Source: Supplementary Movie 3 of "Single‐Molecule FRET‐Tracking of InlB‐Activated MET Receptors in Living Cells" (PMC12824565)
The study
The authors label the bacterial ligand InlB, which binds the receptor MET, with single dyes and follow individual ligand-receptor complexes in the plasma membrane of living human U-2 OS cells, combining single-molecule FRET with particle tracking.

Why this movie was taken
It is an example trajectory for the H–T label pair: InlB labelled at position 64 (H) with the donor Cy3B and InlB labelled at position 280 (T) with the acceptor ATTO 647N. The basal membrane was first photobleached, then left dark for 1 min so that sparse signal returned. Only the donor is excited (561 nm, TIRF, room temperature), so acceptor emission reports FRET, meaning two dyes less than 10 nm apart. Left: overlay of the two channels, apparently donor green and acceptor red; the circle appears to mark the tracked molecule. Right: its x and y position, relative intensity (donor green, acceptor orange) and FRET efficiency E (blue) against time. 40 ms per frame; printed clock 54.80 to 56.68 s. Scale bar 1 µm.

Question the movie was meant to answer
How do the position, donor and acceptor signals and FRET efficiency of one labelled complex behave over time?

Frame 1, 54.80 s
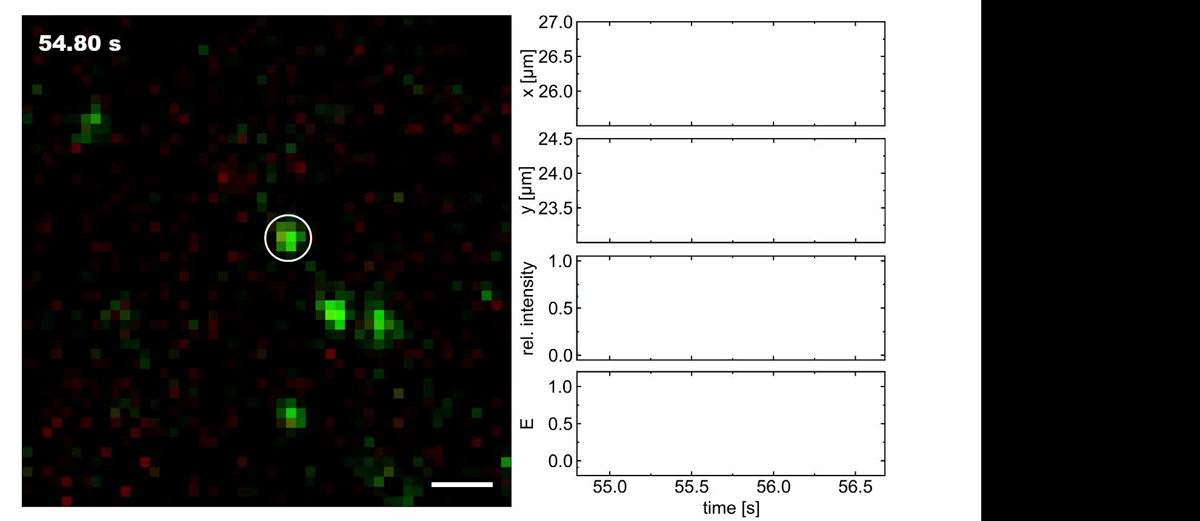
MET is a receptor tyrosine kinase that spans the plasma membrane. From other work, InlB, a *Listeria* surface protein, binds its ectodomain and promotes a 2:2 complex in which two ligand-bound receptors sit side by side (PMC11531568). This lets the kinase domains phosphorylate each other and helps the bacterium enter the cell. Each InlB here carries one dye, so FRET requires two ligands within 10 nm, one with donor at H and one with acceptor at T. Acceptor emission therefore reports a probable MET dimer, while the track reports how freely that complex moves through the lipid, cytoskeleton and adaptor environment.

The basal membrane is now sparsely populated, with a handful of separate ligand spots. They probably diffused in from unbleached membrane or bound freshly during the dark minute. The circled complex lies about 1.4 µm from its nearest bright neighbour and, like it, is donor-dominated. Its weak acceptor light barely exceeds that of the neighbours, so bleed-through or noise is enough to explain it and energy transfer need not be invoked. All of these spots could be single InlB–MET complexes, donor–donor dimers, or dimers whose acceptor is dark. The plots are still empty, so neither motion nor E can be judged yet.

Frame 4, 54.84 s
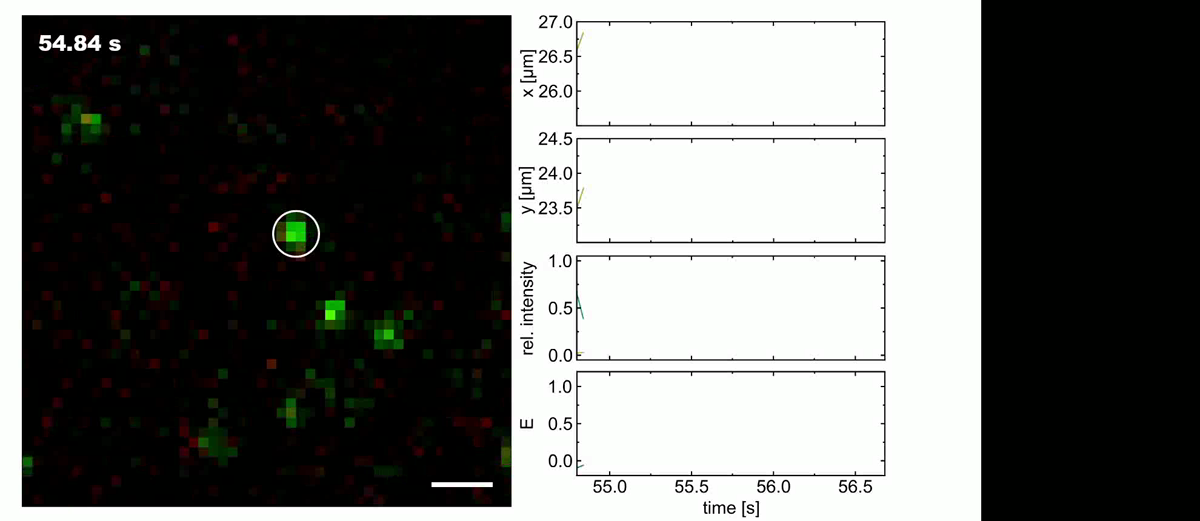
The circled complex is mobile, but its donor is not passing measurable energy to an acceptor. In 40 ms the spot shifts about 0.15 µm in the image, which fits a receptor diffusing laterally, although one step cannot give a diffusion coefficient or rule out localization error. The plots suggest a larger step of about 0.2–0.3 µm in each coordinate, but the new plotted y lies more than 0.2 µm from the imaged spot. The plotted track appears to follow the acceptor, so it is probably unreliable while the acceptor is this dim.

The acceptor trace starts near zero and E sits slightly below zero, as expected without transfer. Relative donor intensity falls from about 0.65 to 0.4 with no acceptor rise, while the imaged donor spot does not dim. The drop is therefore probably measurement error, perhaps from that misplaced position, rather than the two labels coming together.

A lone InlB–MET complex would give this reading, but so would a dimer with two donors, a dark or bleached acceptor, or dyes too far apart. Zero E does not prove a monomer.

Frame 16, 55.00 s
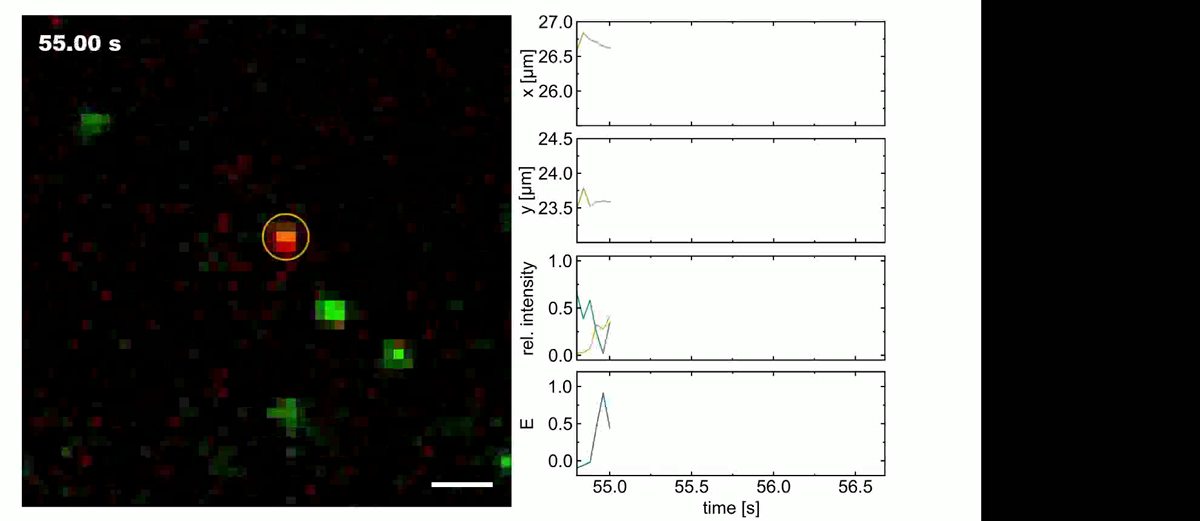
The tracked complex begins transferring energy, so its Cy3B donor now has an ATTO 647N acceptor within 10 nm, as expected for two InlB ligands in a MET dimer. Between 54.88 and 54.92 s, donor falls from about 0.6 to 0.3 while acceptor rises from near zero to about 0.3, bringing E to roughly 0.5. This opposed change, absent in the donor-dominated neighbours, argues against bleed-through.

The acceptor-labelled ligand may have just arrived, unseen because only donor is excited, or it was already bound and its dye left a dark state; this trace cannot separate the two. The peak near 0.9 at 54.96 s comes from a donor dip without a matching acceptor rise, and E returns to about 0.45, so it is probably photon noise or donor flicker rather than a tighter dimer.

Steps are now mostly below 0.1 µm, hinting at slower diffusion, as a dimer engaging adaptors or cytoskeleton might show, but there are too few points to claim it.

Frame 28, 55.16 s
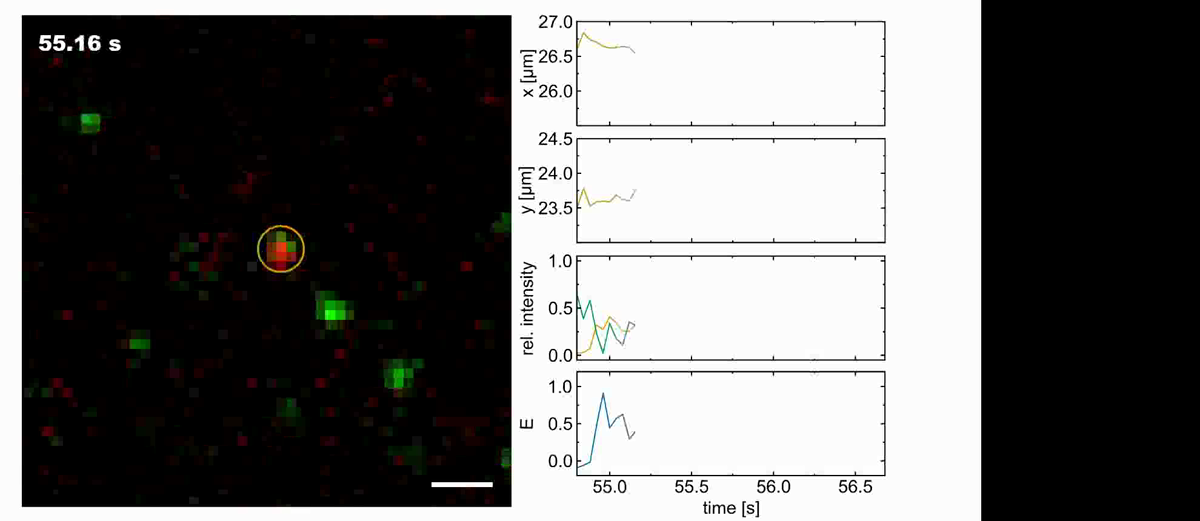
The two InlB ligands stay together and keep transferring energy, as expected for a bound MET dimer. Acceptor signal holds at about 0.25–0.4 and E ranges from about 0.3 to 0.6, never returning to zero, so FRET has now lasted about 0.25 s. InlB-bound MET diffuses at about 0.085 µm²/s on average in HeLa cells at 23 °C (PMC5586345). At that rate unbound receptors would separate beyond 10 nm within about a millisecond, so a chance encounter is unlikely. The complex also shifts by about 0.2 µm while still transferring, far beyond the FRET range, so both ligands must travel together.

The swings in E do not look like the dimer opening and closing. Donor and acceptor fall together by 55.08 s, and at 55.12 s donor recovers with little acceptor change, so photon noise or donor flicker is more likely.

The complex remains mobile, with a last step of nearly 0.2 µm, which weakens the earlier hint of slowing. Its nearest donor-dominated neighbour barely moves, while the next one out has wandered about 0.9 µm since the start, so mobility varies between complexes.

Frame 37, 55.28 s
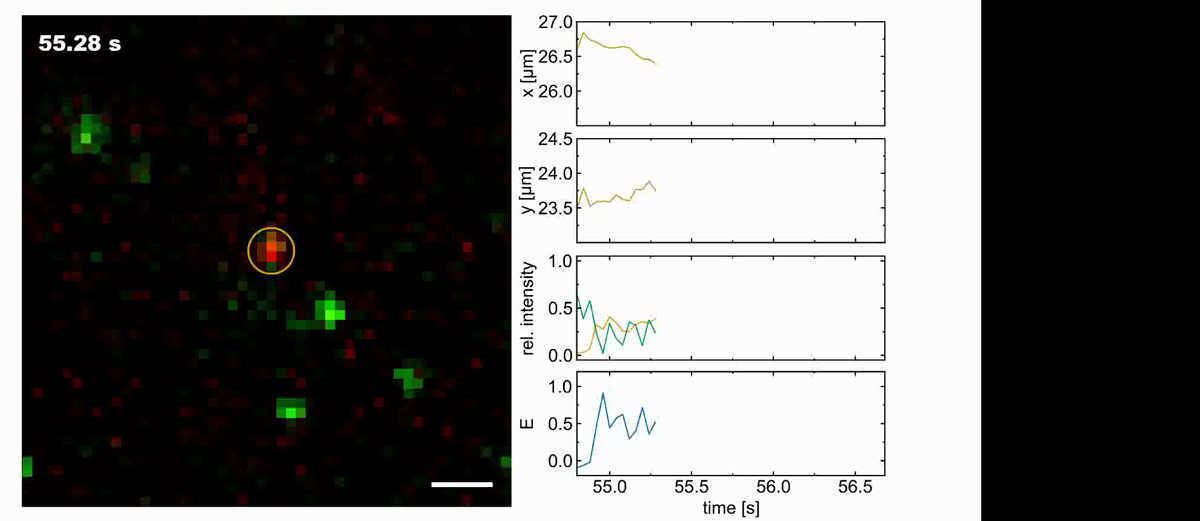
The two InlB ligands remain paired, so the probable MET dimer has now held its FRET state for about 0.36 s while moving through the membrane. Acceptor emission is steady at about 0.33–0.4, and the complex makes a net shift of roughly 0.15 µm, mostly along x. It is therefore still mobile, though these few steps cannot separate free diffusion from confinement.

E swings to about 0.7, then 0.37, then 0.5, driven almost entirely by the donor reading. A change in the distance between the labels should move donor and acceptor in opposite directions, and the acceptor barely responds. The earlier suggestion of donor flicker is also weaker here, because a dimming donor should starve the acceptor too; photon and background noise fits better.

Among the donor-only neighbours, one brightens at 55.20 s and is gone by 55.24 s. This abrupt loss fits a single Cy3B bleaching or blinking, but ligand release is also possible. Another, faint before, becomes and stays clearly visible.

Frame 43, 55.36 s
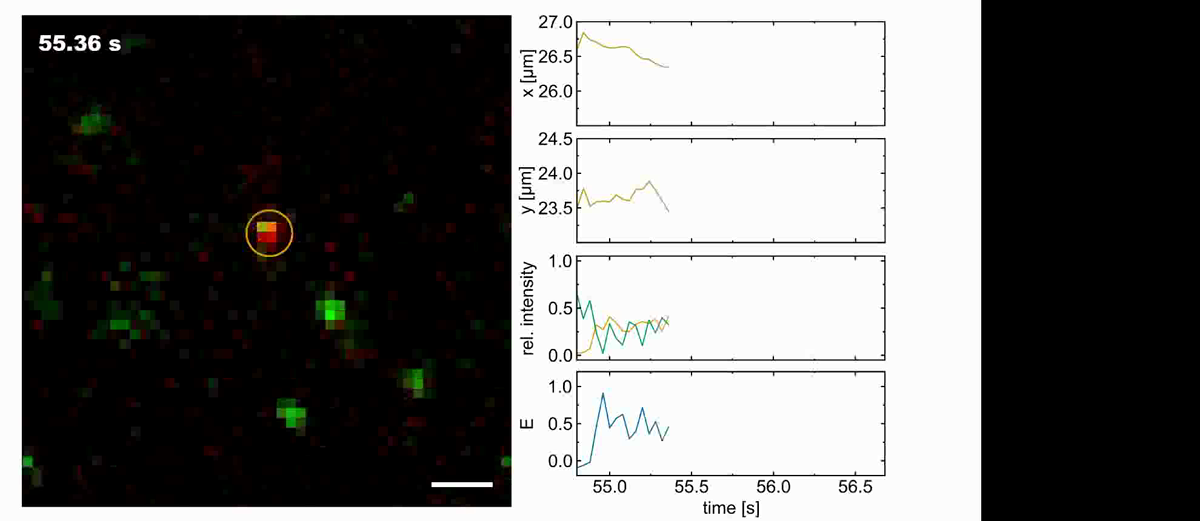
The two InlB ligands stay paired while the probable MET dimer makes its longest run so far. From 55.24 s its y position falls in three successive steps of about 0.15 µm, so it travels roughly 0.4 µm while x changes little. FRET persists, now for about 0.44 s, so both ligands still move as one unit. Three steps in one direction can arise by chance in a random walk, so this does not show directed transport, but it does argue against firm anchoring.

At 55.32 s donor rises to about 0.4 as acceptor dips to 0.27 and E falls to about 0.28; acceptor then recovers and E returns to 0.45. This opposed exchange is what a brief change in dye distance or orientation would produce. However, a diffuse donor patch touches the complex in that same frame and is gone in the next, so a passing, weakly held ligand may have added the donor light. One 40 ms point cannot separate these from noise.

Among the donor-only neighbours, one flares for a single frame, and elsewhere another diffuse donor patch appears, perhaps a rapidly moving ligand. Three others barely move.

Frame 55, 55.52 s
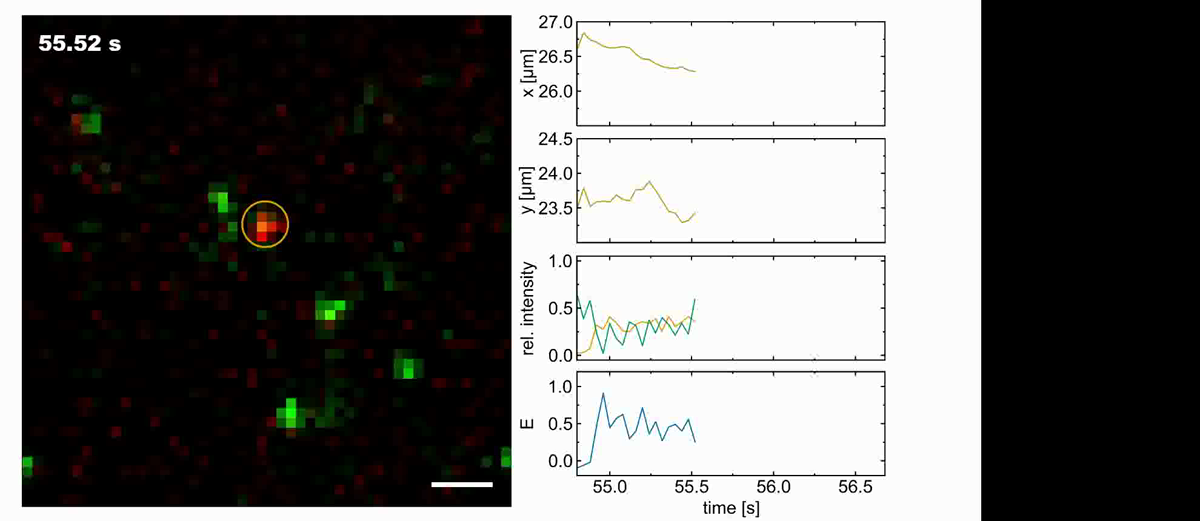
The probable MET dimer stays paired, with FRET now lasting about 0.6 s, and its one-way run ends. It continues to about 23.3 µm in y by 55.44 s, then pauses and turns back by roughly 0.1 µm, while x drifts only slightly. The reversal strengthens the random-walk reading over directed transport.

E stays at 0.4–0.55, then drops to about 0.25 at 55.52 s. The ligands have not separated: donor jumps to about 0.55, near its level before FRET began, yet acceptor holds near 0.36. A single donor losing its FRET partner should not give both readings. The complex itself hardly brightens in the image, while donor light beside it does, so stray light entering the donor reading is the likeliest cause.

That light comes partly from a donor-labelled ligand that becomes clear by 55.44 s, about 0.7 µm from the dimer, and brightens at a fixed place about 0.8 µm away by 55.52 s. A diffuse patch farther off at 55.40 s may be the same ligand moving fast before it slowed, but fresh binding or dye recovery would look similar. It remains far beyond FRET range.

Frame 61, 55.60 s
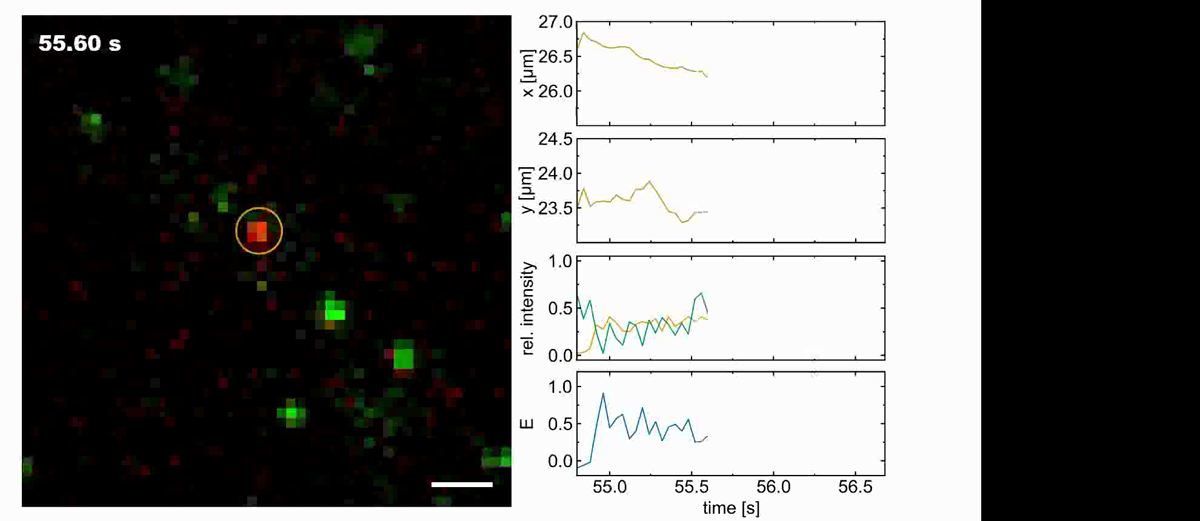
The two InlB ligands stay paired, so the probable MET dimer has now transferred energy for about 0.68 s. It moves only slightly: y holds near 23.4 µm and x slips by about 0.1 µm. The complex is in a slower stretch after its earlier run, but two steps this close to localization error cannot show that it has been trapped.

Donor stays high at about 0.65 at 55.56 s before falling to 0.45, while acceptor remains near 0.4 and E rises only from about 0.25 to 0.33. Ligands moving apart should dim the acceptor, which does not happen. The donor-labelled neighbour about 0.8 µm away is brightest at 55.56 s, with diffuse donor light nearby, and fades by 55.60 s, in step with the donor trace. The complex itself scarcely brightens, so the low E probably reflects light from surrounding ligands rather than a looser dimer. The neighbour's fading fits blinking, bleaching or departure.

Two other bright neighbours stay in place, while a third moves about 0.2 µm.

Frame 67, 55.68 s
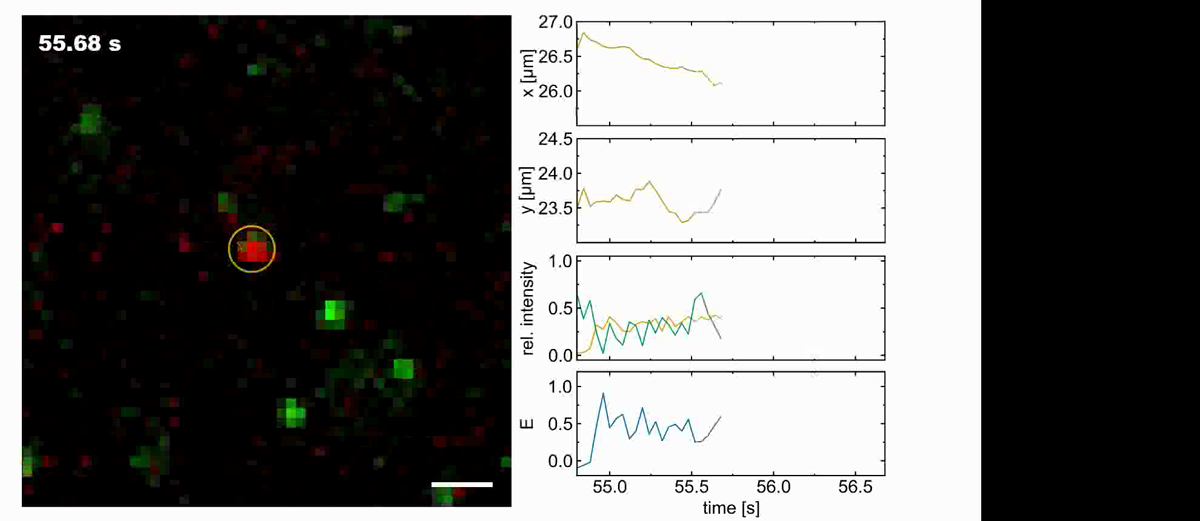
The probable MET dimer picks up pace again with both InlB ligands still paired, so FRET has now lasted about 0.76 s. Over two frames the complex moves back roughly 0.3 µm in y, in steps of nearly 0.2 µm, while x changes by about 0.1 µm. The slower stretch was therefore no lasting trap, and retracing earlier ground fits a random walk.

Donor keeps falling, from about 0.45 to 0.19, carrying E up to 0.6, yet acceptor stays flat near 0.4. Ligands drawing closer should brighten the acceptor, so this is not evidence of a tighter dimer. Donor light around the complex has also cleared, which supports the earlier rise as spillover from other ligands; ordinary noise could shape the rest of the decline. The nearby ligand survives only as a faint spot about 0.9 µm away, at the place it held before, so it dimmed or blinked rather than drifting off.

One of the three bright donor-only neighbours shifts about 0.2 µm and then holds, so it is not firmly anchored; the other two barely move.

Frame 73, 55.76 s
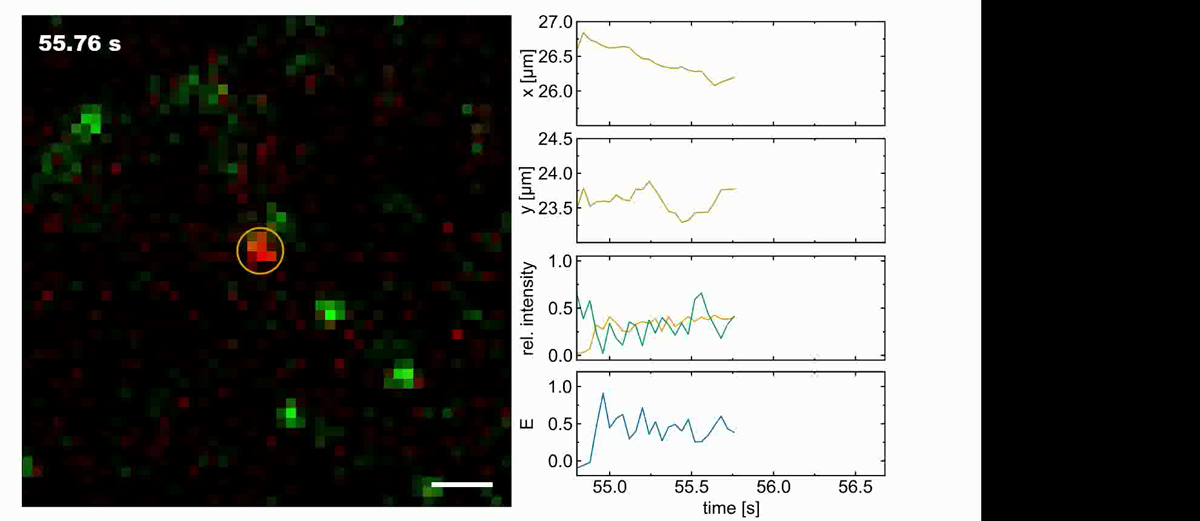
The probable MET dimer keeps both InlB ligands paired, with FRET now lasting about 0.84 s, and it slows again. It shifts only about 0.1 µm along x while y holds near 23.8 µm, so the fast return stops without reversing. This stop-and-go motion still fits random diffusion, and two small steps do not show capture by adaptors or cytoskeleton.

Donor climbs from about 0.19 to 0.4, lowering E from 0.6 to roughly 0.38, while acceptor stays near 0.4. Separating ligands should dim the acceptor, so the pair has probably not loosened. A donor patch now lies about 0.5 µm away, reaching toward the dimer, and probably adds some stray light, although noise alone could span these readings.

Together with diffuse donor patches farther off, this could be a fast, weakly held ligand blurred within 40 ms, but the patches cannot be linked as one molecule. Two bright donor-only neighbours stay in place, while a third keeps shuffling by 0.1–0.2 µm per frame.

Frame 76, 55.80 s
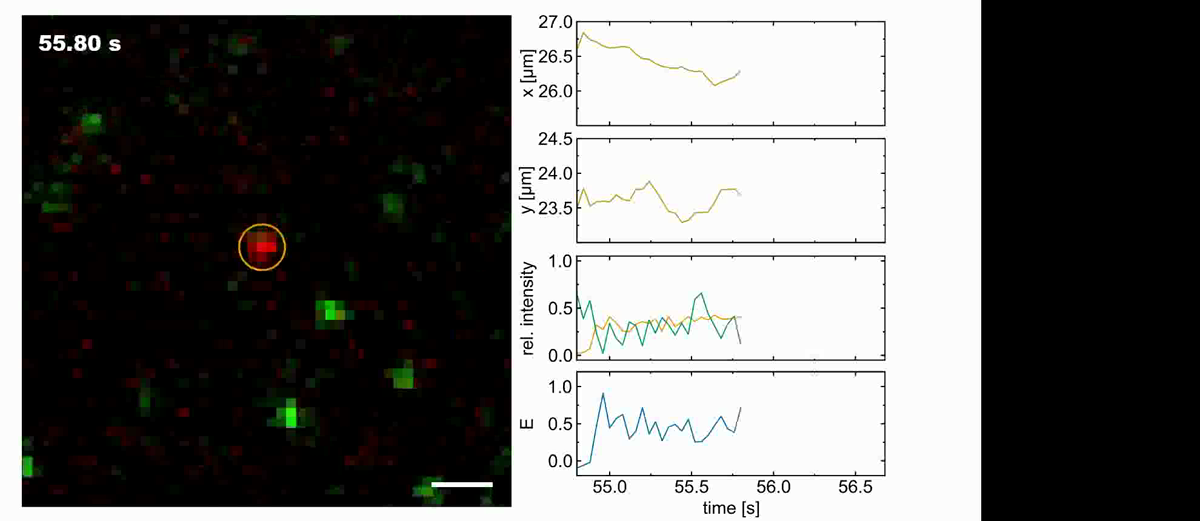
The probable MET dimer keeps both InlB ligands paired, extending FRET to about 0.88 s. It takes another short step of just over 0.1 µm, so it remains in a slower stretch, with no sign of anchoring or release.

Donor falls from about 0.4 to 0.14 and lifts E to roughly 0.7, yet acceptor holds near 0.4. As before, a tighter dimer should brighten the acceptor, so this is probably not a shape change. The donor patch that lay about 0.5 µm away, reaching toward the dimer, vanishes in the same 40 ms, so losing its stray light probably accounts for part of the fall, with noise for the rest.

Diffuse donor patches farther away also mostly disappear, as fast, weakly held ligands might. A donor-labelled ligand about 2 µm from the dimer, weak one frame ago, brightens close to where it was, which fits flicker or blinking better than a new arrival. The three bright neighbours stay in place, but one dims and another brightens, within their usual flicker.

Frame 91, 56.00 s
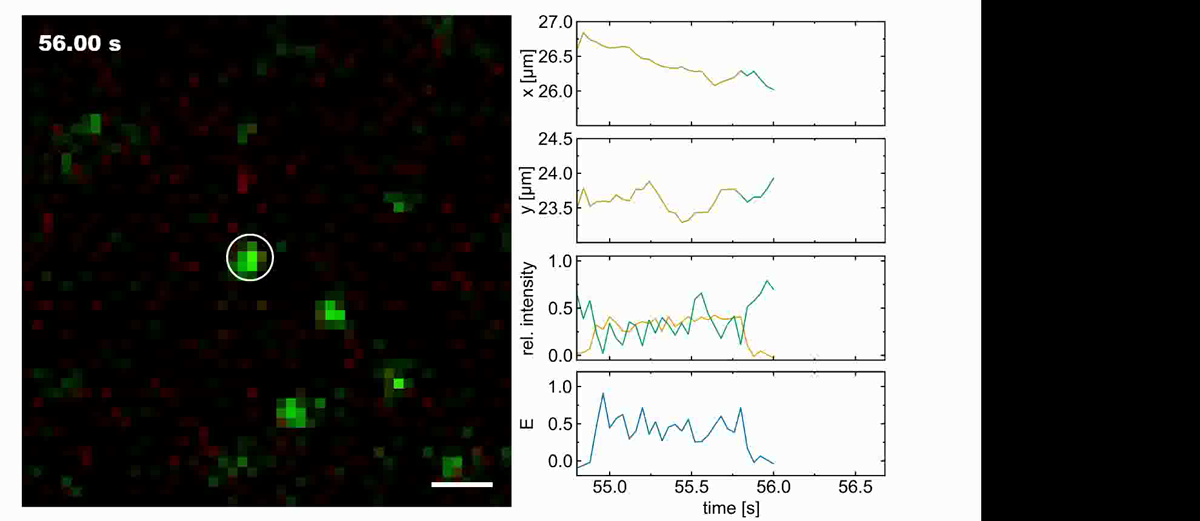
The tracked complex stops transferring energy, most likely because the ATTO 647N on its partner ligand photobleaches. Between 55.80 and 55.84 s, acceptor falls from about 0.4 to 0.1 while donor jumps from 0.14 to 0.5, and E then stays near zero. This opposed single step is what one Cy3B relieved of one acceptor should show, and earlier fixed-cell traces of this complex show the same signature on acceptor bleaching (PMC11531568). It strengthens the case that the preceding 0.9 s was real FRET.

A dark acceptor state, or departure of the acceptor-labelled InlB, would look the same, since an acceptor beyond FRET range is invisible here. The dimer may therefore still be intact, and 0.9 s need not be its lifetime.

The complex keeps moving, by about 0.4 µm from 55.88 to 56.00 s, so mobility gives no clear sign of dissociation. Donor climbs to about 0.8 over four frames with FRET already lost, while the imaged spot brightens mainly in the first two, so much of the later climb may lie in the measurement. Two bright neighbours hold their places and a third drifts by 0.1–0.15 µm.

